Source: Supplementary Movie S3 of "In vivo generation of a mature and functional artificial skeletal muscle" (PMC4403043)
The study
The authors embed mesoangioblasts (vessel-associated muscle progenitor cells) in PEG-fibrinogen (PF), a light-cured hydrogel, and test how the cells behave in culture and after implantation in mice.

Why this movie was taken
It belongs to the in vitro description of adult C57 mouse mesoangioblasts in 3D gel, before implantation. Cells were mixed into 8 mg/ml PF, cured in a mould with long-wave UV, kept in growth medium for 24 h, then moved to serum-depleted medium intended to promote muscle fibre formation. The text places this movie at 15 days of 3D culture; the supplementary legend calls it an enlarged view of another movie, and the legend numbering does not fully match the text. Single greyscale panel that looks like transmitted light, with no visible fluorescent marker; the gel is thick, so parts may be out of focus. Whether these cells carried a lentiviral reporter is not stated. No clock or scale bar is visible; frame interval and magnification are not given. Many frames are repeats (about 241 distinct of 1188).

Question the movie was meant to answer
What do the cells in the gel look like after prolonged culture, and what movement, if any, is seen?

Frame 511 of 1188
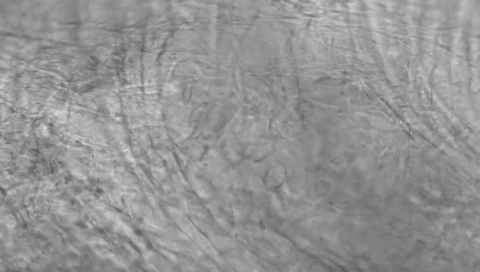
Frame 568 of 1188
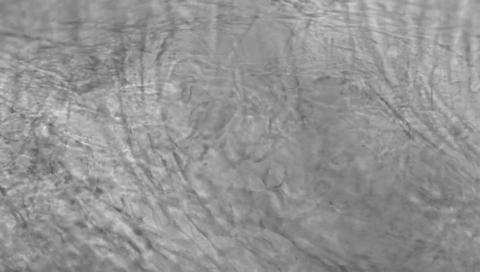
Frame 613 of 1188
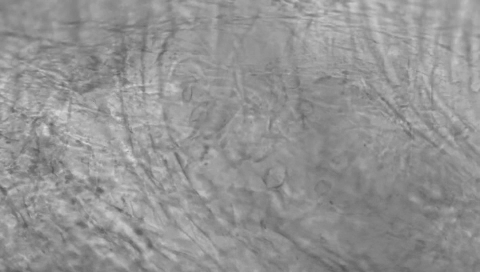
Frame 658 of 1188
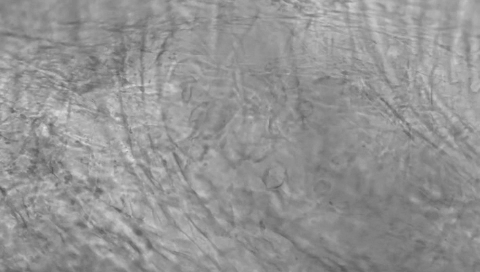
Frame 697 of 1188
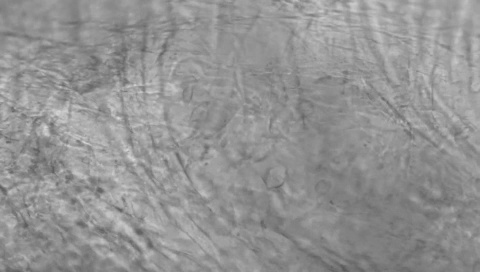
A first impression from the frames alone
Twitches alternate between short and long gaps, suggesting paired firing on a slower rhythm. The onsets in the notes (461, 491, 571, 597, 661, 691, 767, 857, 887, 961) give gaps of about 30, 80, 26, 64, 30, 76, 90, 30 and 74 frames. Short gaps cluster at 26-30 and long ones at 64-90. The onsets that would start each pair (461, 571, 661, 767, 857, 961) lie about 90-110 frames apart. The notes call firing simply irregular, but this stretch looks more like doublets on a slow cycle. A slow calcium or membrane-potential oscillation could re-trigger the cells once a refractory period ends, but that is inference. Onsets are uncertain by about five frames, the pattern was found after the fact, and it does not cover the whole movie.

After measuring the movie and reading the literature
Muscle gel twitches irregularly; pairing resembles chance
A gel of lab-grown muscle fibres twitches as one unit at irregular intervals; in one stretch four pairs of twitches stand out, but the pattern is imperfect, missing from the rest of the movie and its sister movies, and hard to tell from chance.

The slow cycle proposed to drive paired twitches cannot be tested here: there is no calcium or voltage signal, no clock and only one gel. What can be tested is the timing, and it does not support pairing.

Fibres grown from mesoangioblasts in PEG-fibrinogen contract without nerves. In this 15-day gel the whole field jerks together and rests. The twitches are real: 21 events, with all 10 quoted onsets recovered exactly. All 20 timed events deform the field alike (correlation at least 0.991; at least 0.948 without uniform translation), consistent with one mechanically coupled unit. The clip is not looped. New images come every 4-6 file frames, so the tight short gaps of 26-30 frames are five or six images.

The chosen stretch holds four clear pairs. But it starts 14 frames after another twitch (447), 767 has no partner, and afterwards the gaps run 64, 50, 40. Over the movie, short and long gaps switch in 11 of 18 neighbours against 9.3 by chance (p 0.28). Neighbouring gaps in the stretch correlate at -0.60 (p about 0.09), falling to -0.32 with the omitted twitch and -0.04 for the whole movie. Allowing for the choice of stretch gives p 0.27-0.64. This is not simple blindness: the Pearson best-stretch test finds a clean simulated doublet episode 97.5% of the time, though ragged doublets could escape it.

Evidence on the other side: pair starts in the stretch are even (CV 0.094; p 0.008-0.05, 0.048 with the cut-off free), and the window's gaps fit two classes better than one. Both were examined after the pattern was seen, and neither holds for the whole movie. S2, also 15 days, has some close pairs and a mild two-class gap preference but no alternation (12 of 21 switches, 10.2 expected); the 5-day S1 shows runs of even gaps. Alternation therefore repeats in 0 of 2 movies.

The best reading, inferred at about 83%, is irregular spontaneous twitching with a chance run.

The paper reports spontaneous contraction and whole-plug movement; its text passages, Figure 1, blot source data, supplement and review file gave no timing. Nearest is PMC5095645, opened: synchronous spontaneous bursts in nerve-free myotubes, attributed to electrical coupling. PMC6141091 describes spontaneous contraction in PEG-fibrinogen. Nothing here remains as new; a longer, timed calcium recording would be needed to revive the idea.

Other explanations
1. A real, brief doublet mode on a cycle of about 90-110 frames: about 8%. For: 4 pairs; even pair starts. Against: 447 and 767 do not fit; no excess of switching over the movie; absent in S2 and S1. A slow calcium or voltage wave beneath it is untested.

2. Two independent rhythmic groups interleaved: about 3%. Against: one displacement field, even after removing translation (at least 0.948). Two pacemakers driving the same tissue are not excluded. In S2 displacement direction varies more.

3. Playback resampling or compression makes the pattern: about 5%. Short gaps are 5-6 images, so their tightness is partly quantisation; 6 of 20 onsets fall on phase 1 of the 30-frame compression cycle, the rest are spread. Not a loop: the closest two twitch images still differ by 1.8 grey levels.

4. Outside knocks: about 1%. The motion is non-uniform and convergent (mean divergence about -0.009), though out-of-plane motion contributes.

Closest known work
Nearest, opened: PMC5095645 (passages). Nerve-free rat myotubes contract spontaneously, with concomitant bursts of field potentials from day 3-4, attributed to electrical coupling through incomplete fusion. Same: synchronous, spontaneous, grouped activity. Differs: 2D, electrodes; no short-long alternation in the passages read.

PMC6141091 (passages): satellite-cell myotubes contract spontaneously in 3D collagen, fibrin and PEG-fibrinogen. Same material and behaviour; different cells; no interval pattern in the passages read.

Abstract only: PMC4337710 (human myobundles contract spontaneously); PMC3579757 (mesoangioblasts in PEG-fibrinogen, transplantation).

Searches for paired or doublet twitches in culture gave nothing specific. Nothing is left as new: the only addition would be the alternation, which did not hold up.

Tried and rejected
Lag-1 Pearson and Spearman; turning points; short/long switch counts; longest alternating run (9 gaps, p 0.18); fixed-period scan; one- vs two-component gap fits; jitter; two simulated-doublet controls; compression phase; loop check; displacement fields.

Side result not claimed: in the main movie, twitches after shorter gaps look larger (peak rho -0.63, p 0.0035; net of rest position -0.49, p 0.035). S2 does not show it (rho 0.03, p 0.89), and with about two images per twitch peaks can be missed.

Could not be run: calcium or voltage imaging, true frame times, more gels. S1's small signal makes its 18 events less certain.

